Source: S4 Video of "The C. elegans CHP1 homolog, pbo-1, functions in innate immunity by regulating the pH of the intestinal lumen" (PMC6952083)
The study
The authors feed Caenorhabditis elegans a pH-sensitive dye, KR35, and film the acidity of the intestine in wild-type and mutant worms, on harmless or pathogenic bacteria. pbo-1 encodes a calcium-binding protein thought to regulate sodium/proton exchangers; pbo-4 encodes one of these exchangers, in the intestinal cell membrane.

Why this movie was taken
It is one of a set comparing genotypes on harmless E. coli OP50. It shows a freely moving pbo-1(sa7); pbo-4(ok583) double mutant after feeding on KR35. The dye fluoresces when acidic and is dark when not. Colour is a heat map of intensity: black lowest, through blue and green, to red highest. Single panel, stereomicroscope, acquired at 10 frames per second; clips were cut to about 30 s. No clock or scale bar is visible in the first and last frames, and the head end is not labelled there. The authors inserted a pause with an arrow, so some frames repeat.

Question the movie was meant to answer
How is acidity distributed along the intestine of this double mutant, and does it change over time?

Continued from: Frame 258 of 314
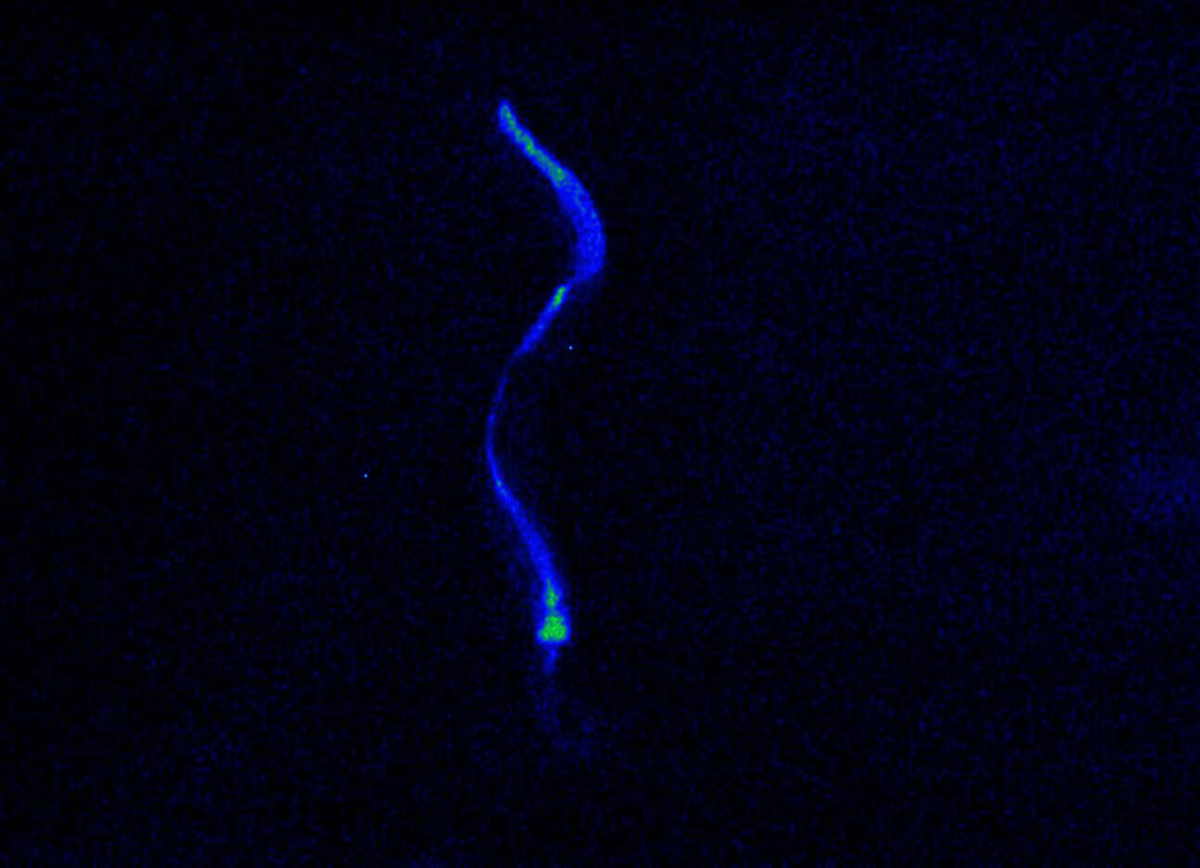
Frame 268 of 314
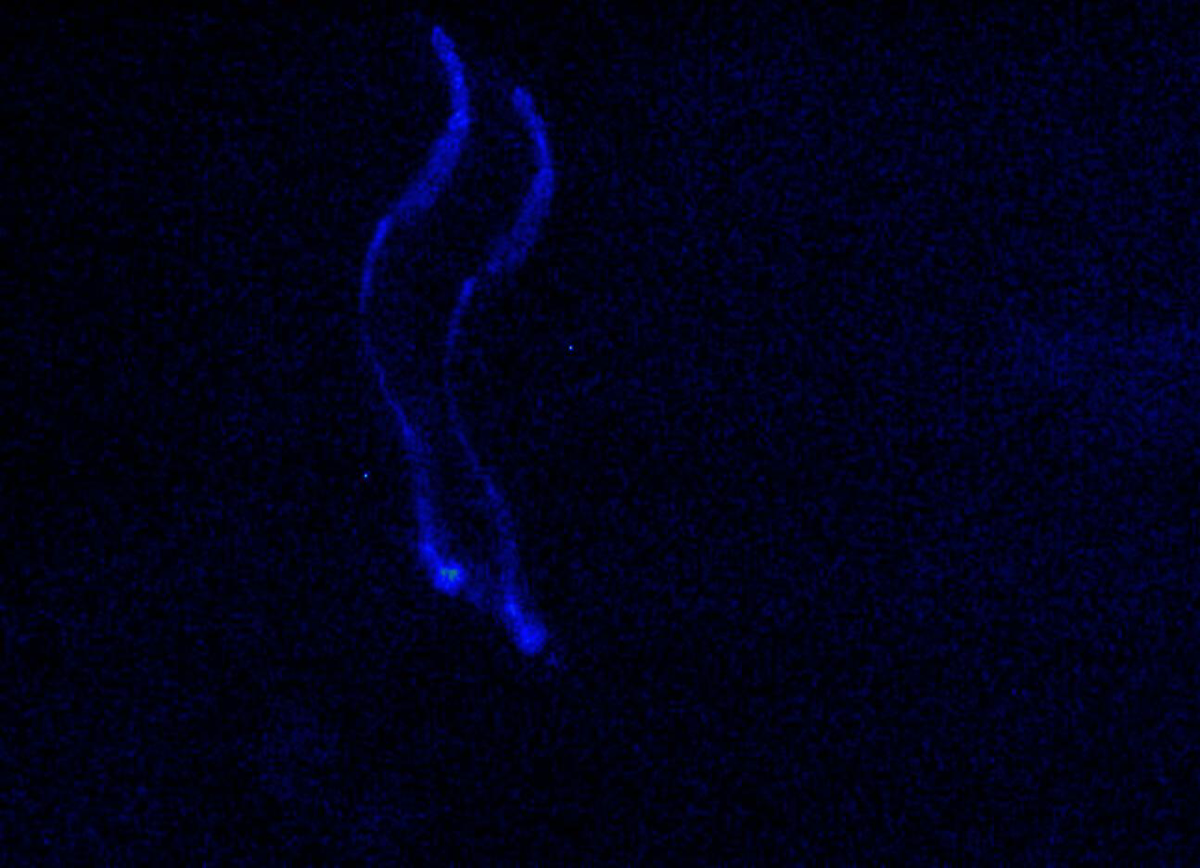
The double mutant has ended its reversal and crawls forward again, with both ends of its intestine still acidic. Against the faint substrate patch, the gut advances by roughly an eighth of its visible length in 0.8 s, allowing for one stage shift. The posterior follows the path of the front, as when B-type motor neurons drive body-wall contractions from head to tail, known from other work. The pharyngeal extension swings aside and the bulb begins to turn after it.

KR35 stays strong in the bulb and the streak behind it. The posterior line persists and reaches slightly farther forward as its bend flattens, while a small streak returns at the rear of the anterior gut. Both probably reflect lumen shape or focus, though local acidification is possible. The patch ahead of the posterior segment keeps its place, and I see no acid front or posterior contraction.

The final dimming shows two gut outlines offset equally at both ends, so it is stage movement, not alkalinization.

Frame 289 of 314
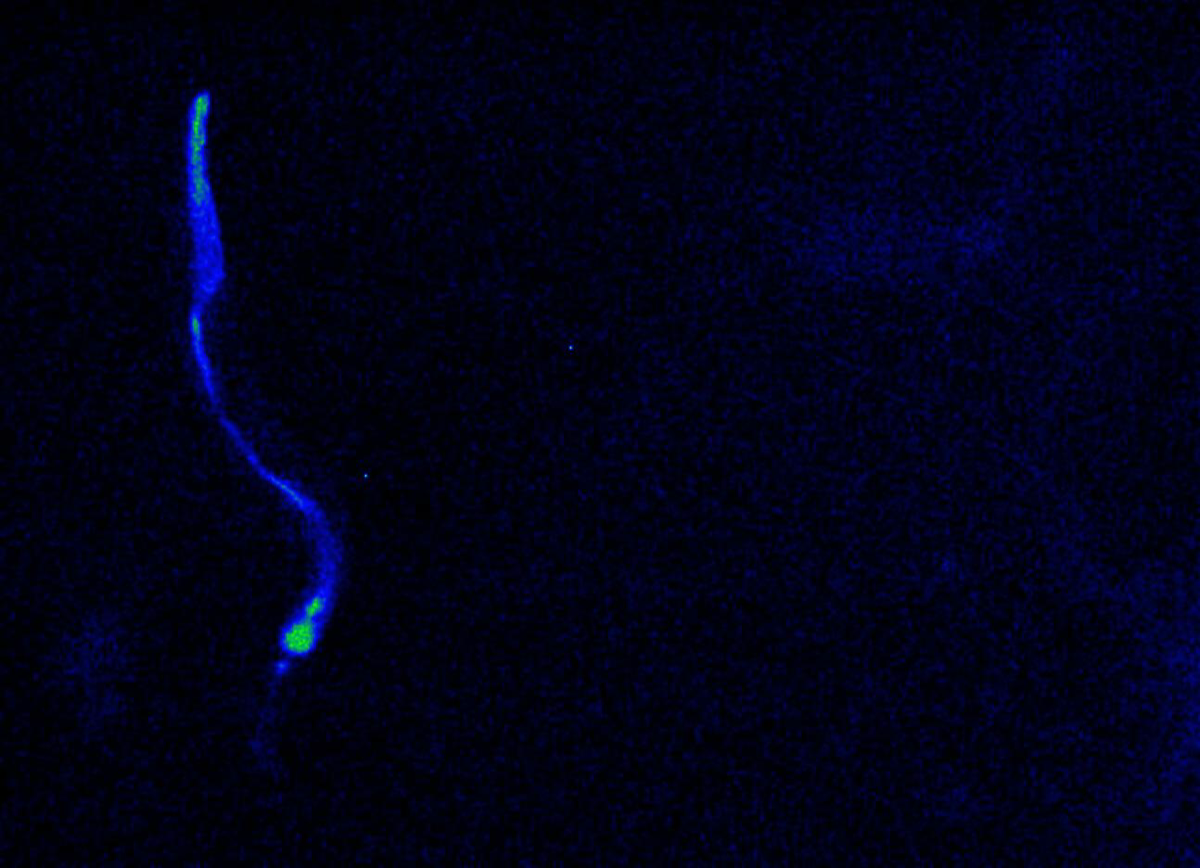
The double mutant crawls forward and turns its front end to the other side, while both ends of its intestine stay acidic. The return of sharp KR35 signal confirms that the last dimming was stage movement. The gut advances about a fifth of its visible length in 1.4 s. The pharyngeal extension swings across first, then the bulb turns after it and a new bend forms in the anterior gut, as when body-wall contractions pass from head to tail. The last jump is mostly stage movement, since the substrate patch shifts nearly as far.

The bulb remains strong, and the bright line keeps filling the rear half of the posterior segment as that region straightens, so this posterior signal does not depend on one posture. The streak at the rear of the anterior gut sharpens, then fades as the bend forms behind the bulb. It keeps its place along the gut, so it probably reflects lumen shape or focus. No acid front crosses the thin mid-gut, and the tip advances smoothly, without an abrupt posterior contraction.

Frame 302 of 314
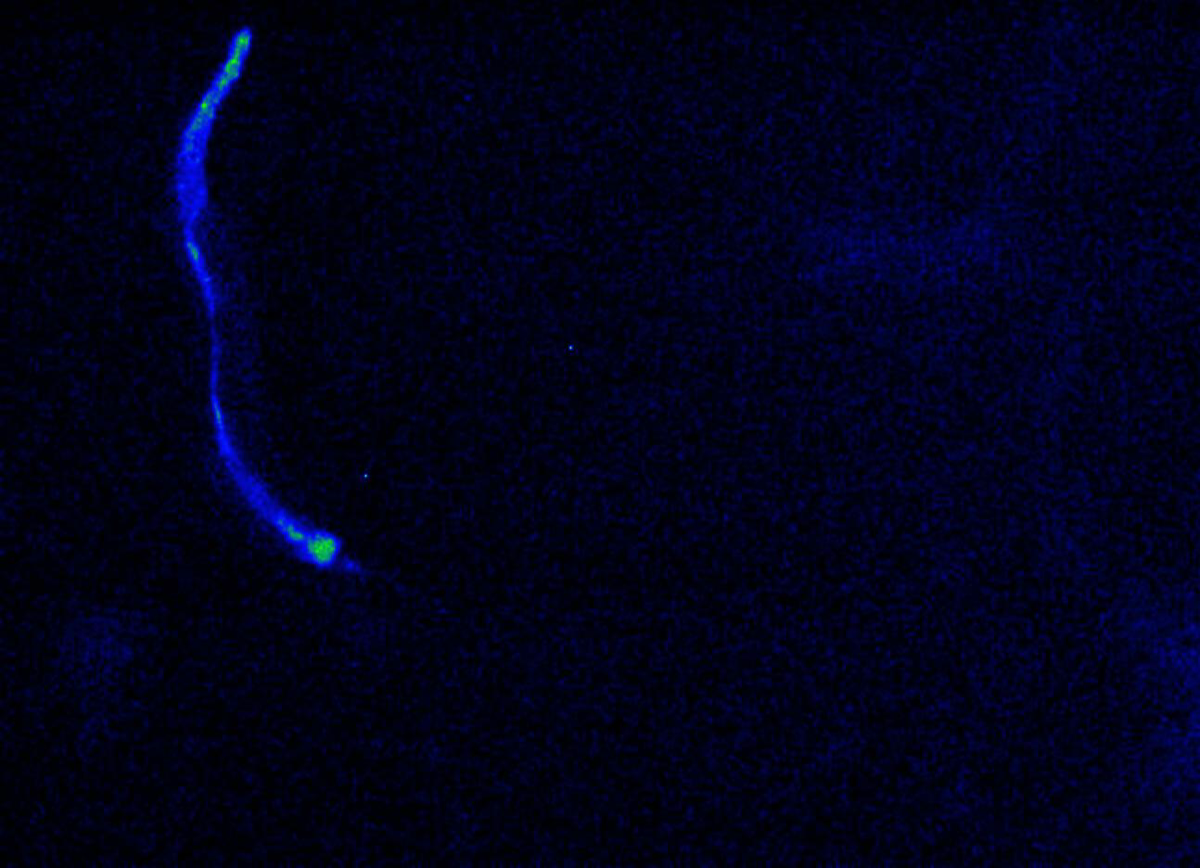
The double mutant reverses again for about 0.9 s and then starts forward, with both ends of its intestine still acidic. The faint substrate patch stays put, so this is true locomotion. The gut backs up tail-first by roughly a sixth of its visible length, and the anterior bend unwinds as the bulb withdraws. The tip then eases forward while the pharyngeal extension swings to the other side and the bulb turns after it, so the animal probably reorients after a short reversal.

KR35 stays strong in the bulb, and the bright line persists in the rear posterior segment, only more broken at the end. The streak at the rear of the anterior gut brightens as that region straightens and fades as a new bend begins. This repeats the earlier link to posture and favours lumen shape or focus over a pH change. The mid-gut stays thin, with no acid front. The tip's turnaround is not a defecation contraction, because the bulb stops retreating at about the same time and the posterior does not shorten abruptly.

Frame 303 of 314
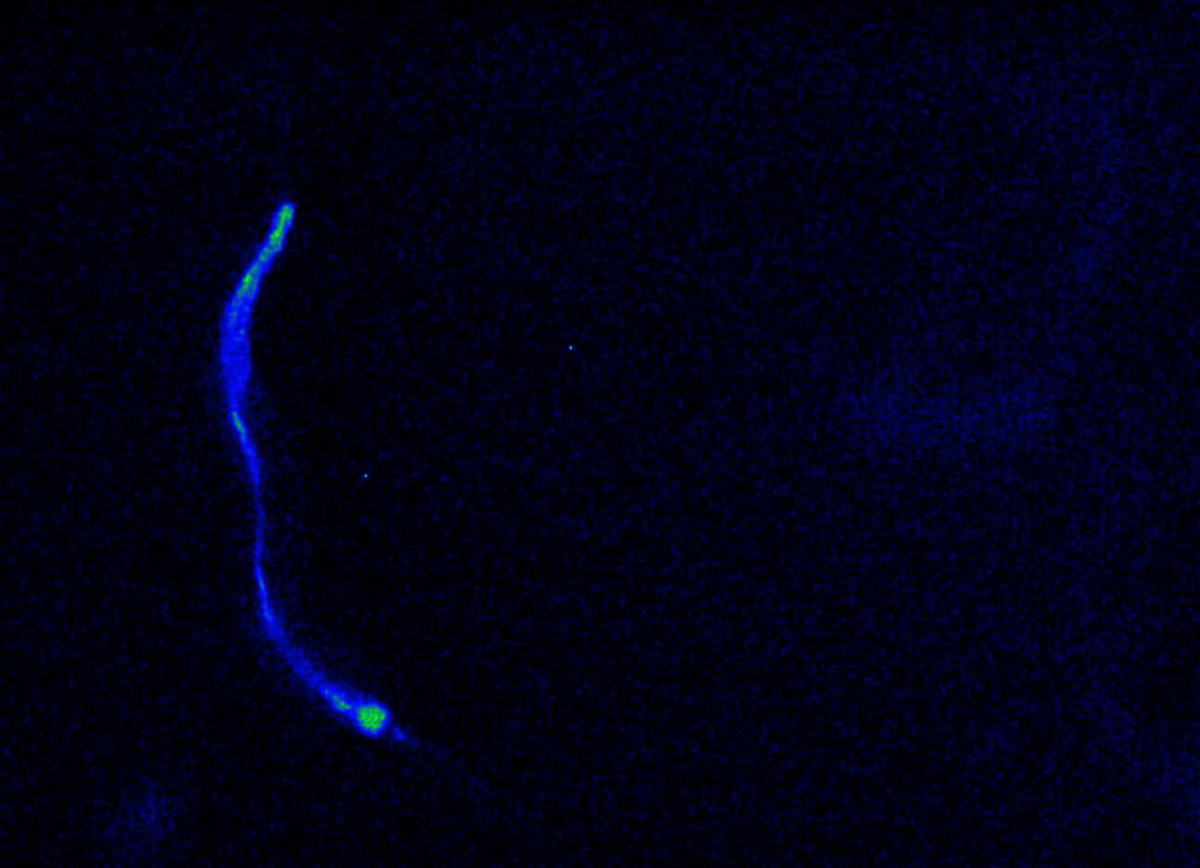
The double mutant's intestine keeps acidity at both ends, and this 0.1 s step is another recentring rather than a physiological change. The bulb, the posterior tip and the faint substrate patches all shift by nearly the same distance in the same direction, and the body bends are preserved. The worm's own progress is therefore too small to judge.

KR35 remains strong in the anterior bulb, and the patch ahead of the posterior segment and the thin mid-gut keep their places. The line in the rear posterior segment looks brighter and more continuous at once. The broken look I noted last time was therefore probably frame-to-frame variation, slight motion blur or weaker light near the edge of view, rather than a loss of acidity. A real pH rise and recovery this fast, coinciding with the stage shift, is unlikely. I see no acid front and no shortening of the posterior body.

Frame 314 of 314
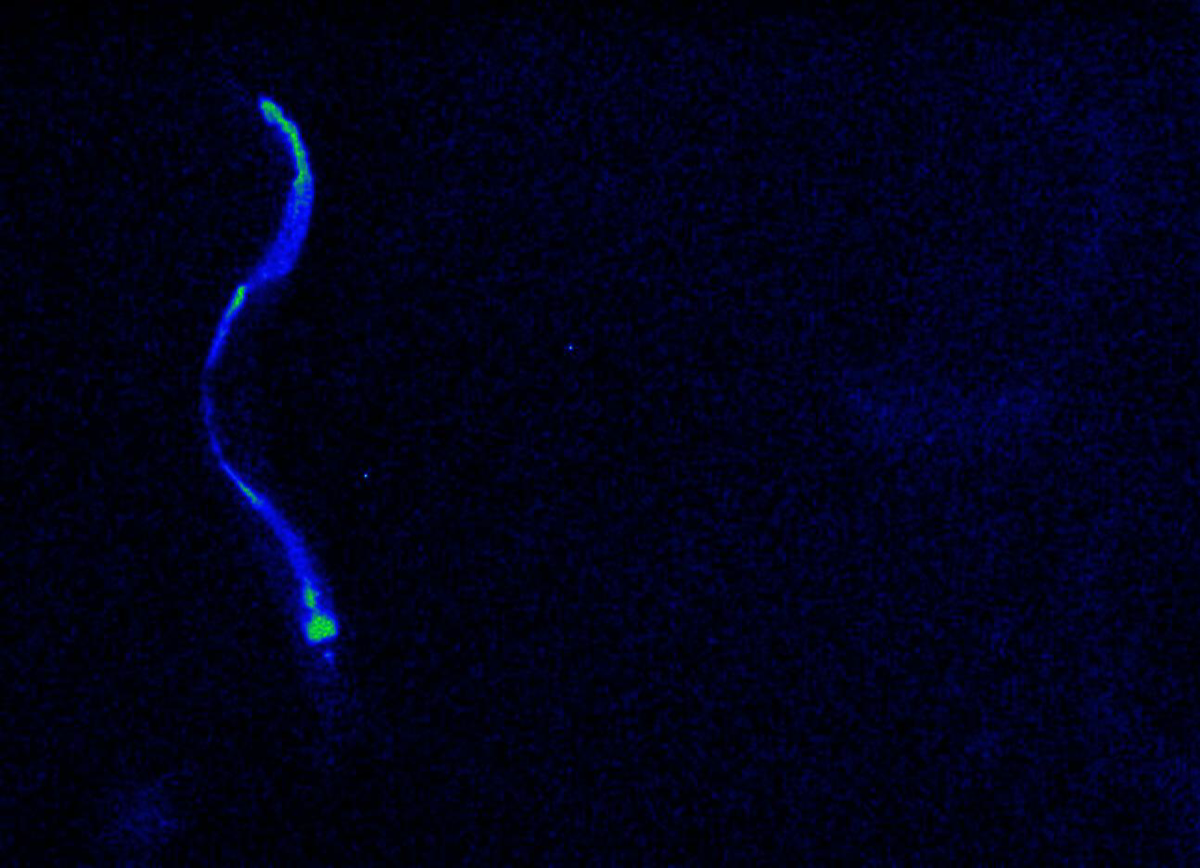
The double mutant breaks off its brief forward start and reverses again, with both ends of its intestine still acidic. After about 0.2 s nearly at rest, the gut backs up tail-first by almost a fifth of its visible length while the substrate patch stays put. A new bend forms at the tail and the older ones pass headward, so the reorientation I inferred earlier did not last. A thin spike beyond the posterior tip fits the tail and supports the head assignment.

KR35 stays strong in the bulb and rear posterior segment. The patch ahead of that segment fades at the apex of a bend and brightens on leaving it, which again favours lumen shape or focus over pH. The gut does not shorten, so this is no defecation contraction.

Overall, both ends are acidic except during one episode, when the posterior faded, the front dipped for about 3 s and gut contents were probably expelled. The front then recovered quickly and the posterior more slowly, with no acid front seen travelling between them. The clip is shorter than a wild-type cycle, so it cannot show whether this episode recurs.

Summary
The worm's intestine is one epithelial tube whose apical V-ATPases acidify the lumen. In wild type, calcium oscillations every 45–50 s time posterior proton release through PBO-4. This double mutant lacks PBO-4 and functional PBO-1.

KR35 shows acid lumen at both ends from the start (0 s), in an anterior bulb and a posterior segment joined by a thin thread. The worm crawls bulb-first, and stage movements cause sudden dimming (such as 17.8 s). One coordinated episode stands out. The posterior signal fades from front to tip between about 5.3 and 6.4 s, the worm pauses, then backs up as the bulb's signal collapses (about 8.0–8.5 s). By 9 s a faint streak, probably expelled gut content, lies behind the tail. The authors' pause freezes the movie from about 10 to 13 s. The bulb rebuilds within 1 s after it, so the front was weak for about 3 s of real time. The posterior line returns by about 22 s, and both ends stay acidic through reversals and turns until 31 s. I saw no travelling acid front and no posterior body contraction, though the tail was out of view around the probable expulsion.

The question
The movie answers partly. Acidity is concentrated in the most anterior gut and the rear posterior segment, with a weak, narrow middle (frames 1, 53, 258, 314). It is not constant: the posterior fades by frame 64, the bulb drops by frame 84, the bulb returns by frame 144, and the posterior line returns by frame 222. The pause, reversal and streak suggest that these changes belong to one defecation event, although no acid wave links them.

The companion clips help, though their intensity scales may differ. In wild type the front is weak until bright signal arrives from behind while the posterior drains and the gut shortens by about a tenth. In the pbo-4 single mutant the bulb is already bright, then the posterior drains and the bulb weakens around the arrow, much as here. In the pbo-1 single mutant the front half stays bright throughout. The authors' arrow probably marks the transition they scored, but in this clip the front is dim at that moment.

Frames 2 and 179 look dim because of movement, not alkalinization. KR35 intensity also depends on dye amount, lumen width and focus, so pH itself is not measured. The clip is shorter than one wild-type cycle, so it cannot show whether the episode recurs.

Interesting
1. The anterior bulb is acidic for most of the clip and dips around the probable defecation. In wild type, acidity stays at the front for only 3–7 s per cycle (PMC9374441). Local V-ATPase activity or trapped dye might sustain it, and a squeezed lumen might cause the dip. The pattern is fairly certain, its cause is not. Test: film several minutes in wild type, both single mutants and the double, with a co-fed pH-insensitive dye and the tail kept in view to score expulsion.

2. The posterior segment narrows abruptly, with a small bright spot just ahead that keeps its place along the gut (frames 53, 258, 314). This could be a lumen constriction trapping dye at a boundary between intestinal rings. Position is certain, cause a guess. Test: confocal imaging with an apical membrane marker.

3. The posterior fades within about 1 s but regains its line only over many seconds, later than the bulb (frames 53, 64, 144, 222). Rapid alkalinization with slow re-acidification, or dye loss with slow refilling, could explain it. Fairly sure of the timing, unsure of pH. Test: ratiometric imaging in immobilised worms, with V-ATPase knockdown.

